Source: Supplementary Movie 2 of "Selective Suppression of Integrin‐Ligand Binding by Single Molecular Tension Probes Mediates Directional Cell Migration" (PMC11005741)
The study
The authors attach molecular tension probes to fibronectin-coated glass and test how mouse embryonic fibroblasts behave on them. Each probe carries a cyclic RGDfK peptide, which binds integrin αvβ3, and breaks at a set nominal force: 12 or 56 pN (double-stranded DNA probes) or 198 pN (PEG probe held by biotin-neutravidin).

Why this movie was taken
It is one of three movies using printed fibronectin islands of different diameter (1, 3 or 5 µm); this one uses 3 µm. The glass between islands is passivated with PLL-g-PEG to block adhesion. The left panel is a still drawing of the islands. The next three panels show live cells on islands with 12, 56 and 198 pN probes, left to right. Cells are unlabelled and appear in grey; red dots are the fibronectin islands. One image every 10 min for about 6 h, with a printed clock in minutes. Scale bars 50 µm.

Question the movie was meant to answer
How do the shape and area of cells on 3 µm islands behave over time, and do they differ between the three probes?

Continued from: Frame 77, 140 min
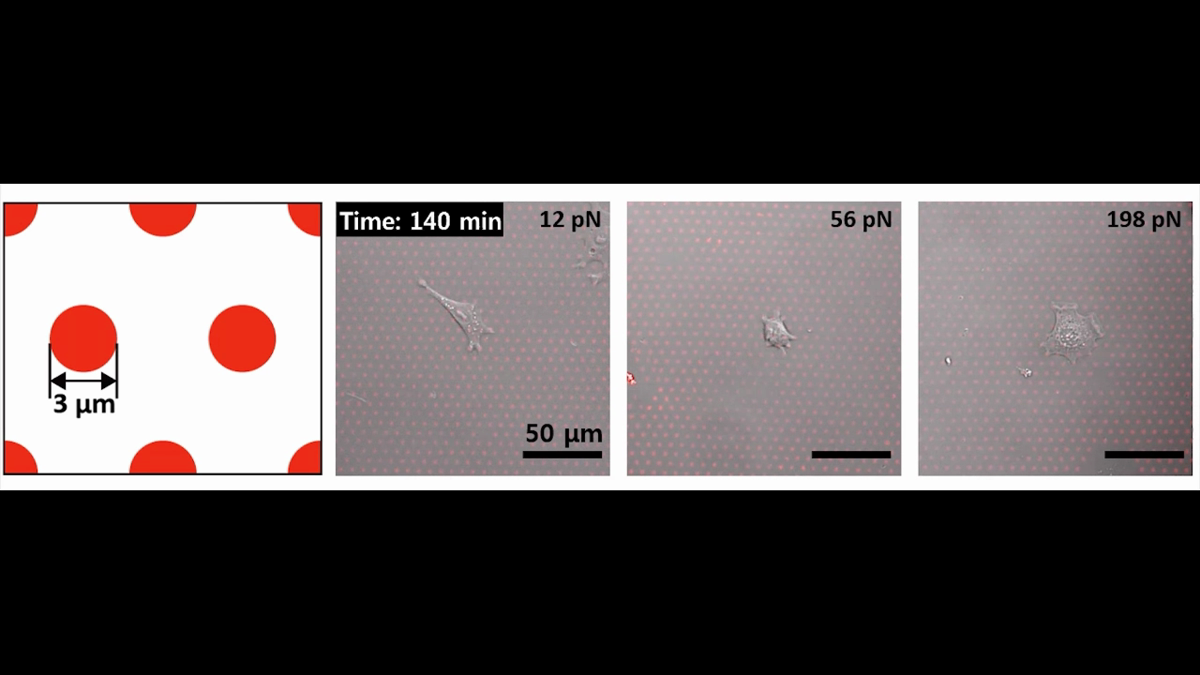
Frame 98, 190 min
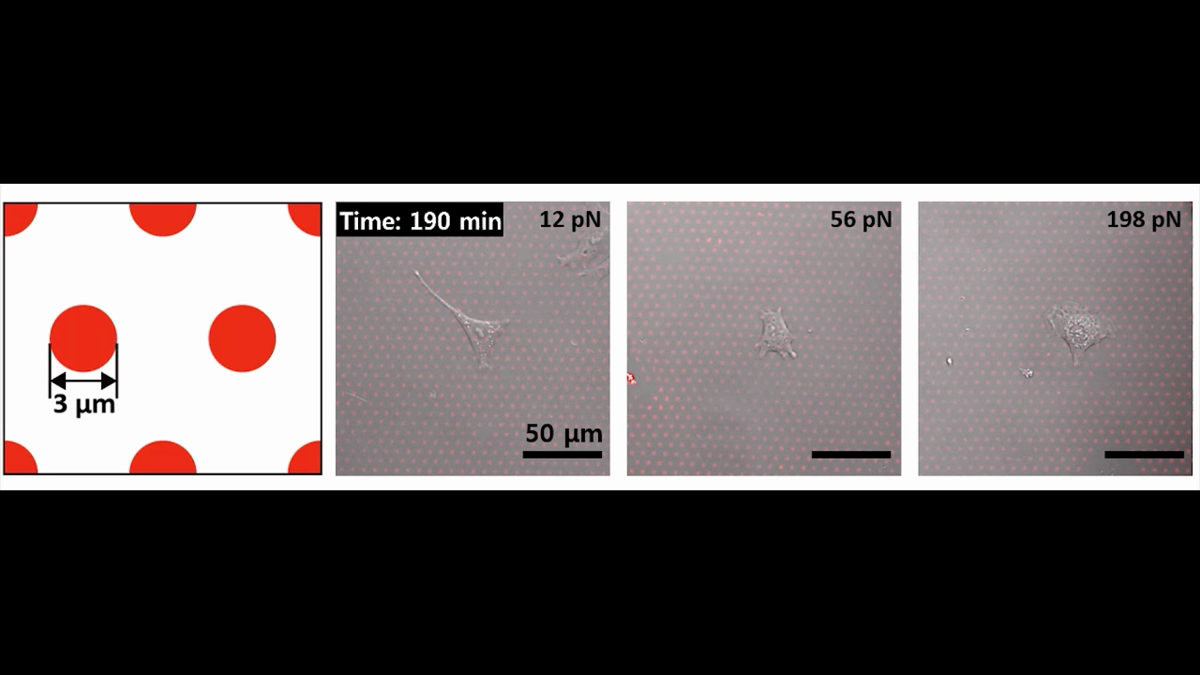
The 12 pN fibroblast is moving its body away from a firm grip at its tail. By 150 min the tail tip had advanced about 8 µm outward, so my 140 min picture of a merely lingering rear contact was too simple. The tip then stayed put until 190 min, while the oval structure that is probably the nucleus ended about 14 µm further the other way. The tail stretched thin, and the front opened into a triangle with inward-curving edges that has since held. Few, widely spaced contacts evidently suffice on this surface, though which ligands carry the load is not visible.

The 56 pN cell is now spreading fastest. Its spikes of 150-160 min gave way to a longer, flatter body with several pointed corners, and its area has grown by roughly a half since 160 min. Enough contacts probably held for tension to build between them, ending its repeated rounding.

The 198 pN cell let go of the row of corners along its lower flank at about 170 min, and that edge drew in to leave a single pointed leg. Its side band was lost, but the top band held and widened into a thin sheet. It has reshaped towards a triangle without clear area gain, probably moving contact from one flank to the other.

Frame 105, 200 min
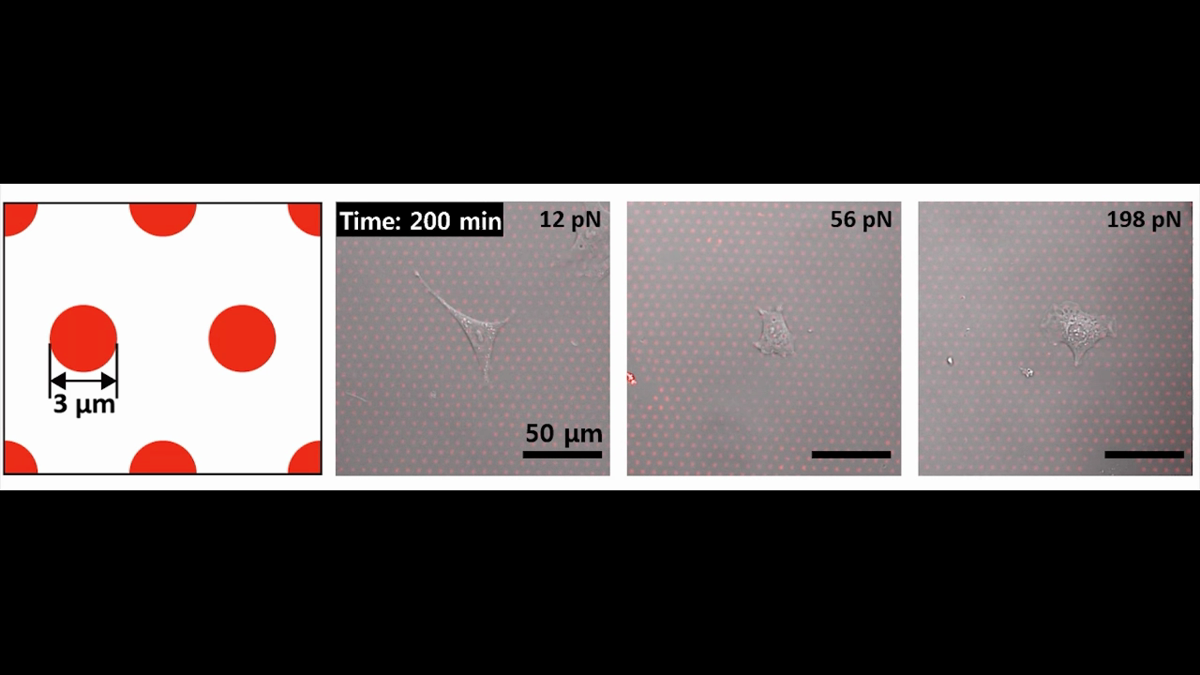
The 198 pN fibroblast keeps expanding its lamellipodium on the flank opposite its pointed side process. A very thin sheet with a ridged rim first curved around the upper flank, then filled in toward the lower leg, covering islands and passivated glass. That leg has narrowed to a pointed tip held nearly in place between inward-curving edges, so contraction probably pulls on it while actin pushes the sheet out elsewhere. The granular body first looked tighter, then broader, so net area gain is slight. The sheet continues the widening of the top band, so that bridging attempt is succeeding where the side band failed.

The 12 pN cell has become a clearer tripod. Its tail tip has not moved, while its lower arm has stretched roughly 11 µm into a thin taper with taut, concave flanks, gaining reach with little breadth.

The 56 pN cell keeps its flatter body. Bright knobs appeared at some corners and vanished, leaving a fringe of short points, so its edge still turns over although its spreading persists.

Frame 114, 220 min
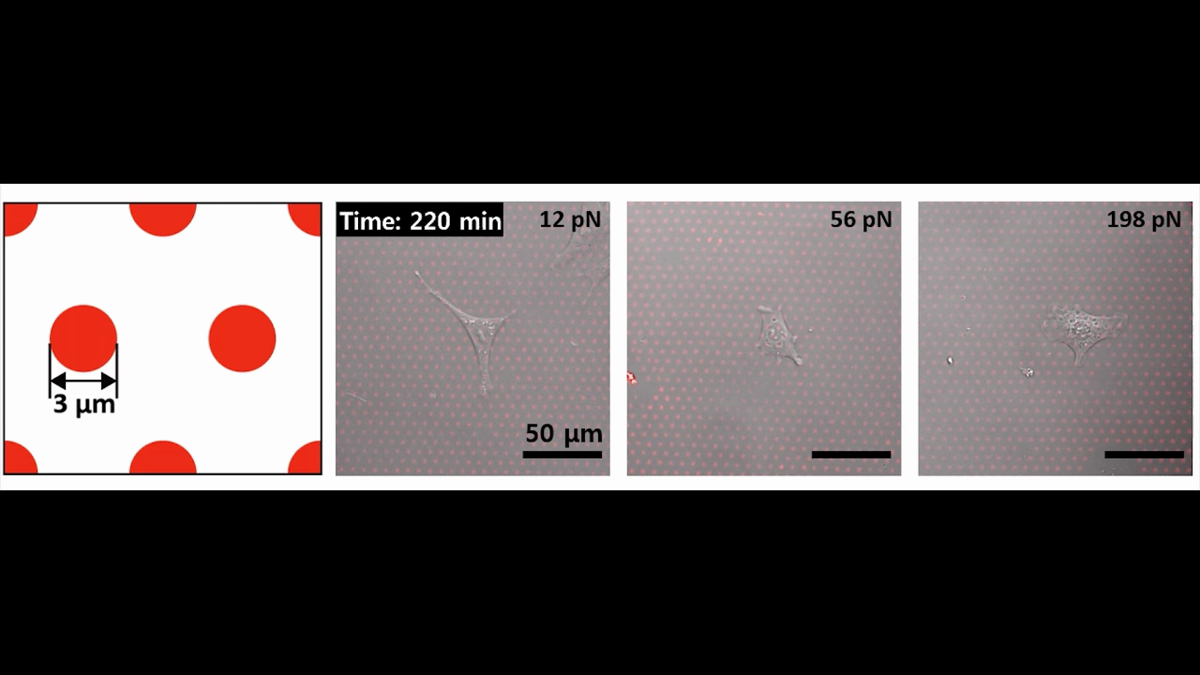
The 198 pN fibroblast is turning its new sheet into anchored spread area. The smooth, ridged rim along its upper flank has broken into short, scalloped corners, several over or beside islands, while a thin lobe persists at the outer side. The lamellipodium probably found fibronectin there, letting contraction draw in the edge between new grips. The opposite side process has also broadened under a thin, ridged sheet and reaches further out, so the cell now protrudes at both ends. The leg tip hardly moves between deepening arcs and probably resists the pull. The result is a modest area gain.

The 12 pN cell's lower arm has advanced roughly 8 µm and swapped its thin taper for a thicker shaft with a blunt, slightly flared end. It probably reached another island and is testing it, while the tail tip stays fixed.

The 56 pN cell has rearranged its flank fringe into a few firmer corners and pushed a blunt process about 7 µm beyond its old lower edge. It is lengthening diagonally and still gaining area, so its spreading continues rather than merely narrowing onto two ends.

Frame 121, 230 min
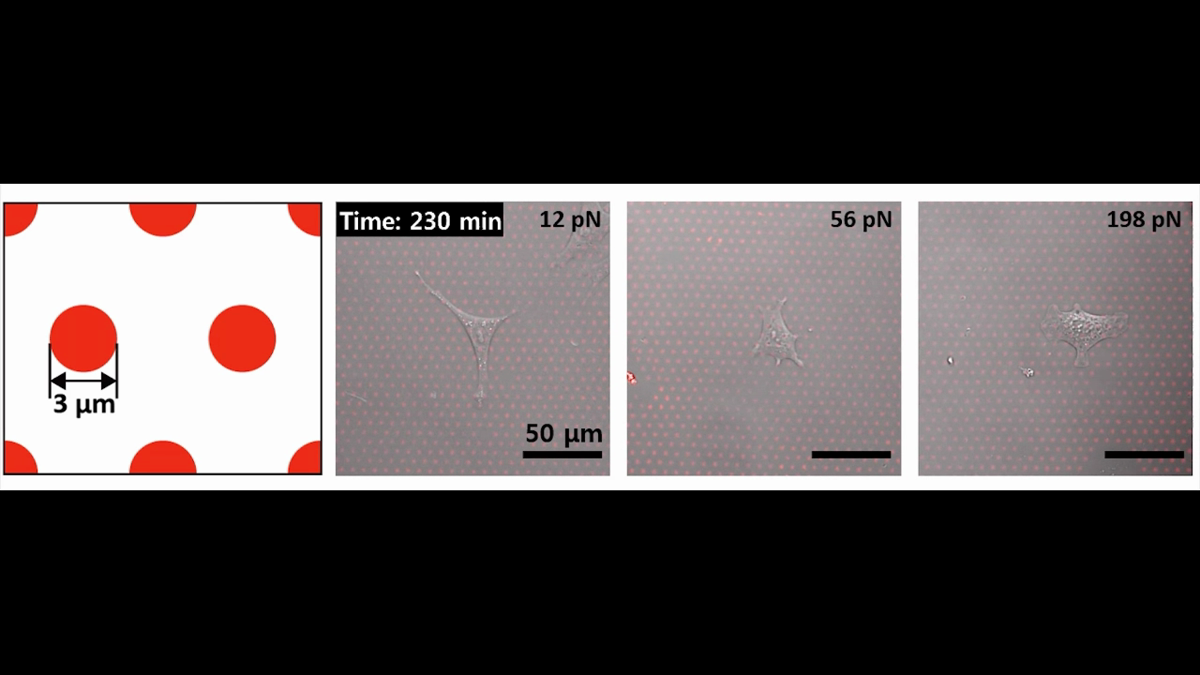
The 56 pN fibroblast has exchanged one anchor for others, so its diagonal lengthening has given way to several contacts. Its upper knobbed corner withdrew, while a tapered process extended from the other side of its upper edge and a lower corner became more distinct. The blunt lower process stayed roughly in place. The edges between these points curve inward, suggesting that contraction is now shared among them. It is reorienting with at most a small area gain.

The 198 pN cell has broadened the tip of its lower leg into a blunt, slightly flared foot at nearly the same position. Its grip there has probably spread sideways, perhaps onto a neighbouring island. Several small corners along the upper edge have merged into a longer, taut span, and the granular body has stretched along it. Contacts are being redistributed with little area change.

The 12 pN cell keeps its fixed tail, but its lower arm has gained about 7 µm. The flared end stays over one row of islands while a thin point grows past it toward the next, consistent with gripping at one site while probing ahead.

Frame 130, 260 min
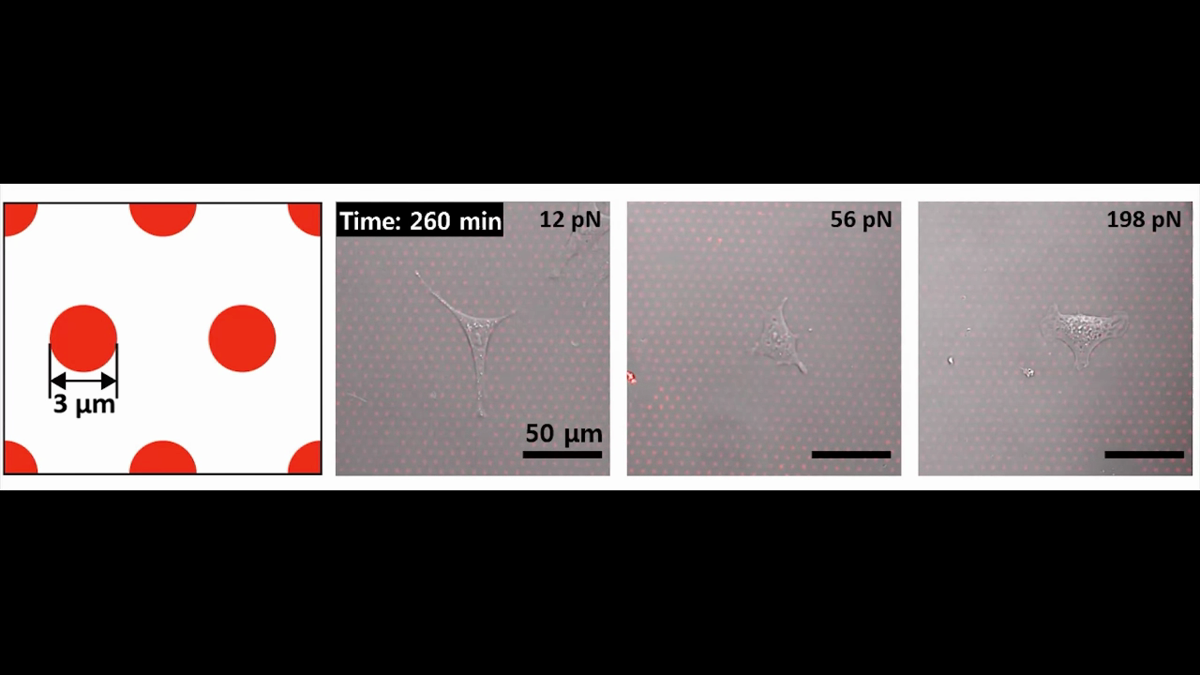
All three fibroblasts are now stretching between far-apart contacts. The 12 pN cell's lower arm advanced about another 6 µm, mostly between 240 and 250 min. The thin probing point thickened and flared again over the next islands, while the older flare behind it shrank to a narrow shaft. The arm therefore seems to step from island to island, with each flare probably a brief hold before actin pushes a new point forward. The tail tip stayed fixed, and the cell again gains reach more than breadth.

The 198 pN cell drew its outer sheet into a pointed upper corner and lost a small knob on its upper edge, leaving one long, taut span with the granular body stretched beneath it. Contraction probably now runs between fewer, stronger grips. Its leg has thickened, with a narrower foot at nearly the same place. Thin sheet persists at both ends of the upper edge, so any area gain is modest.

The 56 pN cell keeps its upper process and extended its lower corner about 5 µm into a spike that held to 260 min, supporting a stable arrangement of a few corners.

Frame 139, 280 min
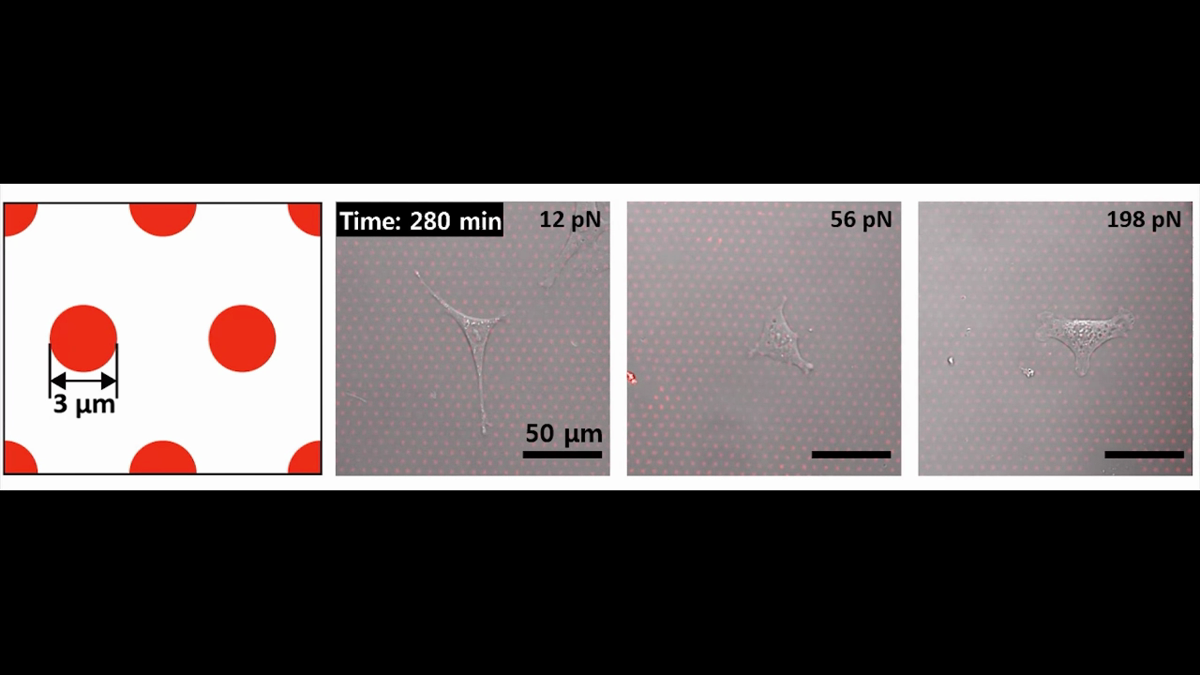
The 198 pN fibroblast is now gaining reach at both ends of its taut upper edge. The thin sheet at one end first engulfed the pointed corner, then split into lobes by 270 min that persist, while similar thin membrane spread at the opposite end, widening the cell from about 54 to 63 µm. Lamellipodia probably push outward from these gripped ends, with the notch marking where the sheet found no lasting hold. The upper span stays straight, and the leg lengthened by roughly 4 µm between its inward-curving edges, so the foot I called nearly fixed has moved outward. The outline encloses about a tenth more area.

The 12 pN cell's lower arm advanced about another 10 µm, while the thick part of its short side arm drew back by about 7 µm and left only a faint strand ahead of it; the tail tip held. It is redistributing reach onto one long axis, with no clear area gain; weakening of the side contact need not mean probe rupture.

The 56 pN cell keeps its few-cornered shape; its lower spike has shifted sideways, leaving a more evenly triangular outline.

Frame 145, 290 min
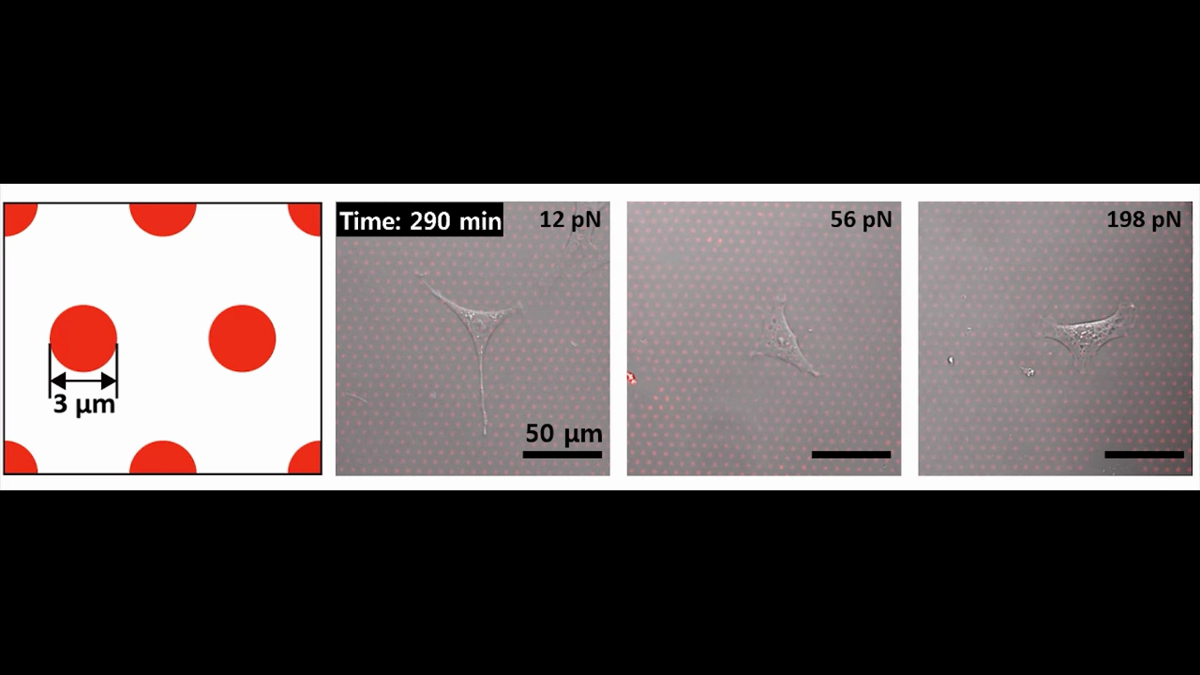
The 12 pN fibroblast has regained its side grip, so the move onto one long axis that I described at 280 min was only temporary. Its side arm pushed out again by roughly 13 µm, and an inward-curving edge now links it to the tail. The body followed, with the probable nucleus shifting about 10 µm toward that edge, and the lower arm kept its tip in place but thinned to a thread as its contents drew back. The cell therefore gains reach, with no clear gain in area.

The 198 pN cell is redistributing membrane between its two ends. At one end the split lobes thinned until they are barely visible, as the body edge beside them drew in. At the opposite end a thin lamellipodium with a bright, ruffled tip persists around the extended process. The foot also thinned. The fading lobes probably lacked lasting grips, and the upper edge now curves and tilts toward the end that is still protruding.

The 56 pN cell extended its lower spike by about 5 µm while its base corner stayed roughly in place, and faint membrane appeared at its upper edge. It is still slowly enlarging. All three cells now share tapered, concave shapes.

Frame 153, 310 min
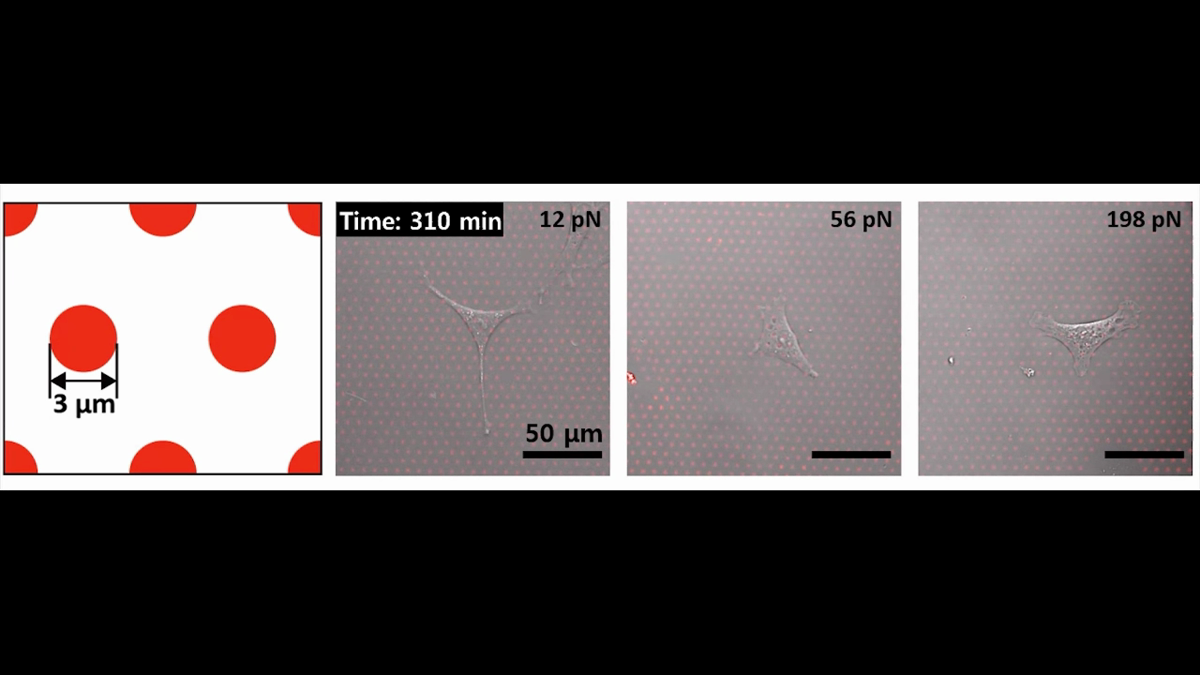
The 12 pN fibroblast is extending its side arm toward a neighbouring cell. The arm gained only about 5-7 µm and its blunt knob thinned into a faint, fan-like tip, while the neighbour's process reached toward it. Actin is probably pushing a very thin sheet over the intervening islands; cell-cell contact or guidance is possible, but no junction is visible. The lower arm's tip holds. The tail tip has slipped inward by roughly 4 µm and now appears beside a neighbouring island, so the grip I called fixed can yield, and the narrower body suggests the three arms pull against one another. Reach again rises without clear area gain.

The 198 pN cell has recovered breadth at both ends of its upper edge. The thin sheet around its extended process broadened with a many-pointed rim, and corners reappeared at the end that had drawn in, leaving a taut, concave edge between them. The fading at 290 min was therefore temporary, and the outline is now the largest so far.

The 56 pN cell keeps its lower spike, base corner and faint upper membrane, with little other change.

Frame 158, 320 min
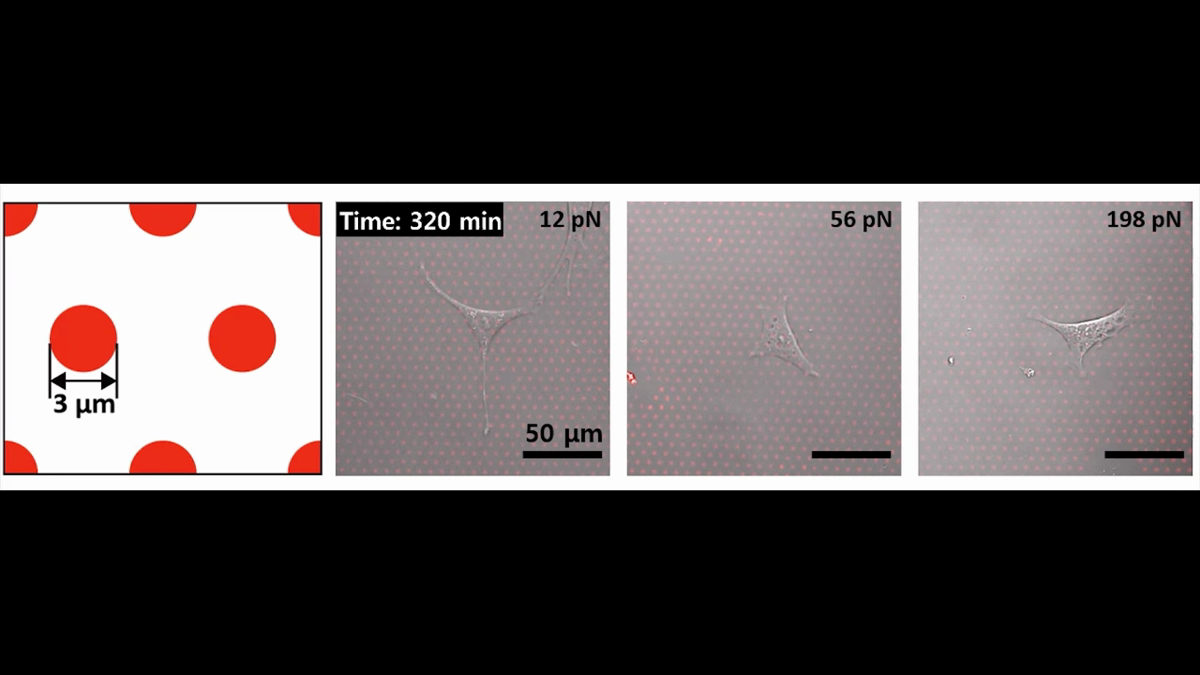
The 198 pN fibroblast is protruding strongly at one end of its upper edge while it draws in membrane at the other. At the advancing end, the many-pointed rim has merged into one broad, very thin sheet that moved about 7 µm further out over islands and gaps, probably a lamellipodium. At the opposite end, the thin lobe first split into several slender points, then resolved into a single process with a small flared tip, slightly further out. The leg thinned to a strand ending in a splayed foot at nearly the same place. Contraction probably cleared the weaker side contacts, while the cell lengthens along its upper edge.

The 12 pN cell's tail tip has advanced outward by roughly 8 µm, but to a different island from the one it held until 280 min, so that end can re-anchor as well as slip. The lower tip holds, and the neighbour's process now ends within a few micrometres of the side arm, without a visible junction.

The 56 pN cell has sharpened its upper process and extended its base corner again, while its lower spike holds. It keeps the area it has gained.

